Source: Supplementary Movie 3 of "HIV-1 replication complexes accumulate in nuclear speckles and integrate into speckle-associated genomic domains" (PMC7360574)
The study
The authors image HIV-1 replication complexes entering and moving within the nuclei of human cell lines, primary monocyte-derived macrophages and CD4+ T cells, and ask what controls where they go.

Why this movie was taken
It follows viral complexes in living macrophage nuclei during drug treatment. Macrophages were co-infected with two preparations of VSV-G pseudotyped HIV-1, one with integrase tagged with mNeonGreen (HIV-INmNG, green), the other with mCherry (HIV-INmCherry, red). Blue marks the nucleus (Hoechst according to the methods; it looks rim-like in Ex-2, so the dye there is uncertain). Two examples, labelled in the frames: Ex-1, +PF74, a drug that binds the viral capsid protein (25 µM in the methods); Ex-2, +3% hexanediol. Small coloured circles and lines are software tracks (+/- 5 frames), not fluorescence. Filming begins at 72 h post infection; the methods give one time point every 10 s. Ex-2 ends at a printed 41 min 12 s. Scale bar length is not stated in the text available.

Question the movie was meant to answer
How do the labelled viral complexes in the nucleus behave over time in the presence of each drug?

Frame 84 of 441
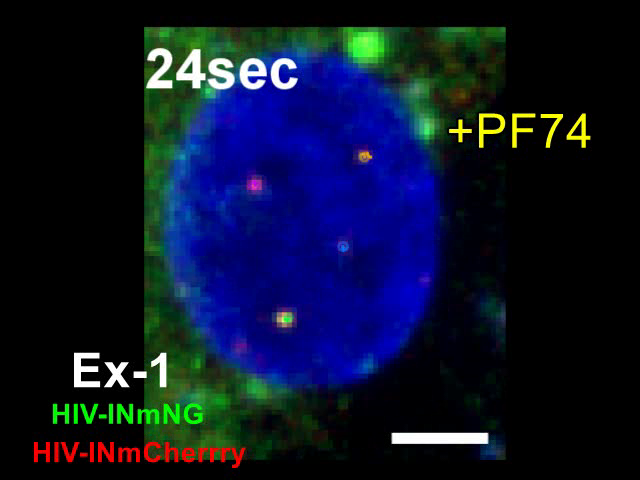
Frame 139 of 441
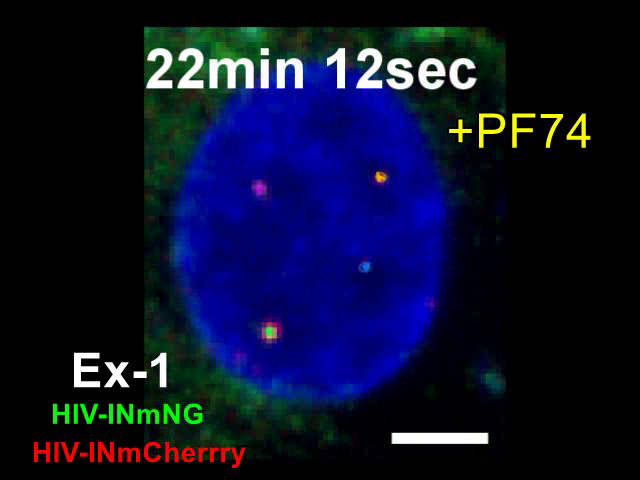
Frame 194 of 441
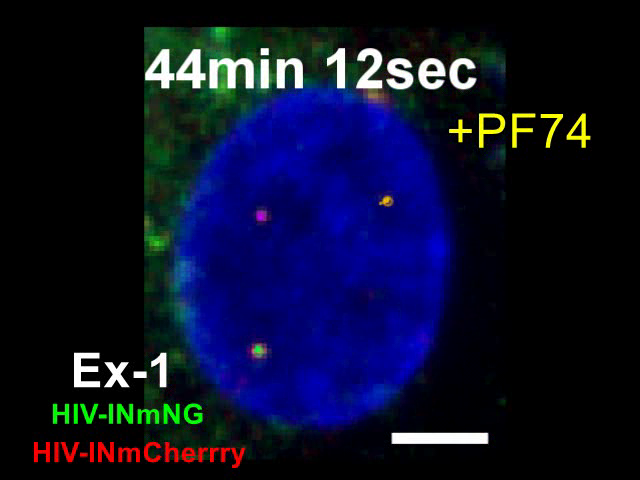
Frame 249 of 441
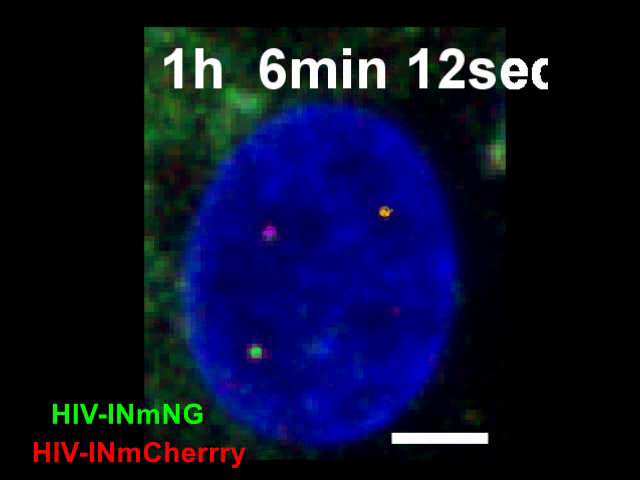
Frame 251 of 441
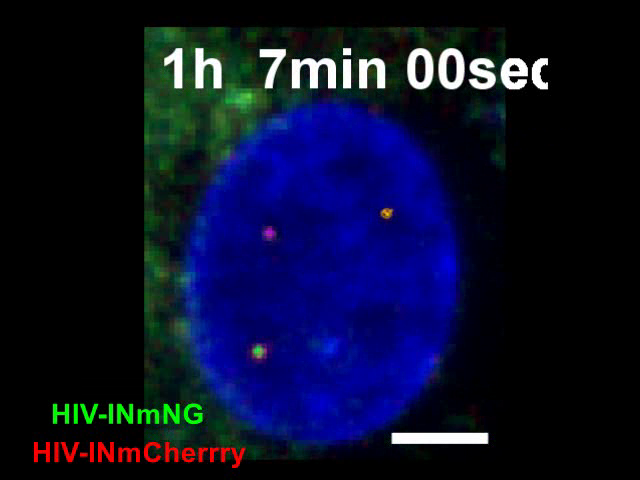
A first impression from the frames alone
Under PF74 the brightest cluster swings slowly along one flank of the nucleus while two other complexes end near their starting places. Seen: read by eye from the contact sheets, the line from the cluster to the magenta-tracked complex turns by roughly 18 degrees over 67 min and shortens by about a sixth. The magenta-orange line turns about 9 degrees, then turns part of the way back. Measured from the centre of the outline, the magenta- and orange-tracked complexes end near where they began, but the cluster has moved by about half a scale bar along an arc toward one side. The notes describe shared turning plus small local shifts and do not total this displacement. Inference: after about 30 min rigid rotation is not enough. The cluster, or the chromatin or compartment holding it, moves within the nucleus as one compact body. Slow relocation of a whole cluster after capsid contacts are blocked is one possibility. Shear of chromatin, tilt, or a poorly fitted outline are others.

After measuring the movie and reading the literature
Virus cluster shifts within a drug-treated macrophage nucleus
In the one drug-treated macrophage shown, the brightest of three measured HIV clusters shifts sideways inside the nucleus over an hour; about half of that disappears once the turning nucleus is allowed for, and no effect of the drug can be shown.

What cannot be tested comes first. There is one PF74-treated macrophage, with no vehicle partner, no pre-drug stretch, no speckle marker and no depth information. The cause of any movement is therefore untested.

The geometry reported by the first reader holds. In 1 of 1 treated nucleus, and for 1 of 3 complexes followed throughout, the line from the bright two-colour cluster to the magenta complex turns 18.5 degrees and shortens 16%. Against the outline the cluster moves 52 px, half a scale bar, while the other two end within about 5 px of their starts.

About half of this is shared. The nucleus turns about 10 degrees, by its outline and by its Hoechst texture. Placed on the texture, the cluster shifts 27 px, magenta 15 and orange 5-6; the blue-tracked complex shifts 14-16 px before its track ends. Most of the cluster's residual is there by 18-24 minutes, earlier than the reader thought. A neighbouring chromatin hole moves about 8 px, so relative motion in projection is real. One small-patch test was less favourable to the shared-turning account, but that method was unstable.

Is this larger than without drug? In matched 67-minute windows, corrected for turning, the Ex-1 cluster shifts 9.7-10.5% of nuclear length and the single measurable untreated merged cluster, in Movie 1, 5.2-10.0%. Uncorrected, Ex-1 is larger: 15% against 7.7-11%. Over ten minutes the untreated cluster is the more mobile. One control cell, at an earlier time after infection, cannot show equality; it only shows that a shift nearly this large occurs without PF74. Movie 2 could not be measured, and Ex-2's untreated stretch is too short and coarse to help.

Tilt remains open. Texture correlation declines, and the authors describe lateral, axial and rotational nuclear movement.

The paper captions the clusters immobile and not displaced. Supplementary Fig. 3 scores only whether clusters break. Fig. 5h shows macrophages almost unaffected at 30 minutes, and Fig. 7 shows slow exit over days. This path is not plotted in any of these. The nearest later work reports speckle exit in macrophages within an hour of PF74 or lenacapavir and notes its disagreement with this paper; slow wandering of untreated complexes is older.

Conclusion: observation confirmed. Motion of the cluster relative to projected chromatin is supported in one cell; a role for capsid contacts is not shown. Most likely the nucleus turned while the cluster wandered, perhaps with parallax. 3D stacks with a speckle marker, before and after drug, would decide it.

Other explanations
A. PF74-driven release and creep out of a speckle: about 0.15. For: drug present; the cluster moves past a steadier chromatin hole and is the largest mover of 3; PMC12811339 reports PF74/LEN-induced exit from speckles in macrophages within 1 h. Against: an untreated cluster comes close (n=1); in the source, macrophage VRCs stay about 70% in speckles after 30 min PF74 at 6 hpi (small drop, one asterisk in Fig. 5h) and fall only modestly by 24 h (Fig. 7b). Required test, speckle marker plus pre-drug baseline: cannot be run.
B. Tilt or roll seen as parallax in a maximum projection: about 0.25 as main source of the residual. For: texture correlation over the hour falls to 0.74-0.83, new bright foci appear; cluster peak signal falls from 247 to about 160-200; axial movement stated by the authors. Against: the outline axis ratio stays about 1.22-1.26; an affine fit removes only 1-2 px. Required test, z-stacks: cannot be run.
C. Pure rigid turning or outline-fit error: under 0.05. Three estimates (outline axis, texture rigid, texture affine) each leave a residual.
D. Edit, splice or overlay artefact: under 0.05. The restart precedes the interval; fluorescence moves with the overlay in the four frames enlarged.
Accounts can overlap.

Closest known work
Nearest: PMC12811339 (opened, passages): in macrophages infected 72 h, LEN or 15 uM PF74 strips CPSF6 and causes exit from speckles into adjacent interchromatin space within 1 h, noting its disagreement with the source. Same cell type, time after infection, drug class and time scale; differs in a speckle stain and fixed-cell scoring. What is left here as new is only one unquantified live path of a compact cluster relative to chromatin, without proof of exit or drug effect.
PMC7360574 (opened; source): clusters stable under PF74, slow speckle exit, moving nuclei; path not quantified.
PMC13223229 (opened, passages): PF74 or LEN causes exit of cores from speckles, live with a speckle marker.
PMC5578721 (opened, passages): untreated nuclear complexes show slow restricted diffusion, about 0.6-1 x 10^-4 um2/s, for hours.
PMC7780146 (opened, passages): nuclear clusters in macrophages; the passages returned do not address motion.
PMC535927 (search listing only): registration for global movement and local deformation when tracking nuclear particles.

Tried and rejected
Local patch tracking at each spot was unstable (chained and direct estimates up to 20-30 px apart for magenta and orange), so it is not a main measure. For the cluster, the 45-px patch moved about (-26,-4) against (-48,-21) for the spot; the 30-px patch gave (-2,4), which would put nearly all of the shift down to the cluster and so goes against my half-shared reading. The right-rim fiducial could not be tracked. First Movie 1 segmentation failed in early frames, redone in checks. My first comparison used unequal durations (Movie 1 about 92 min) and outline-only values; replaced by matched 67-min windows. Ex-2 pair changes of 12-19 px in 10 min are dropped as support: the nucleus there is about 320 x 285 px and native pixels may be about 8 px, so they are only about 2 native pixels. Movie 2 outline fits gave long axes of 254-420 px and unstable angles, so unusable. Independence of frames 1-83 rejected.

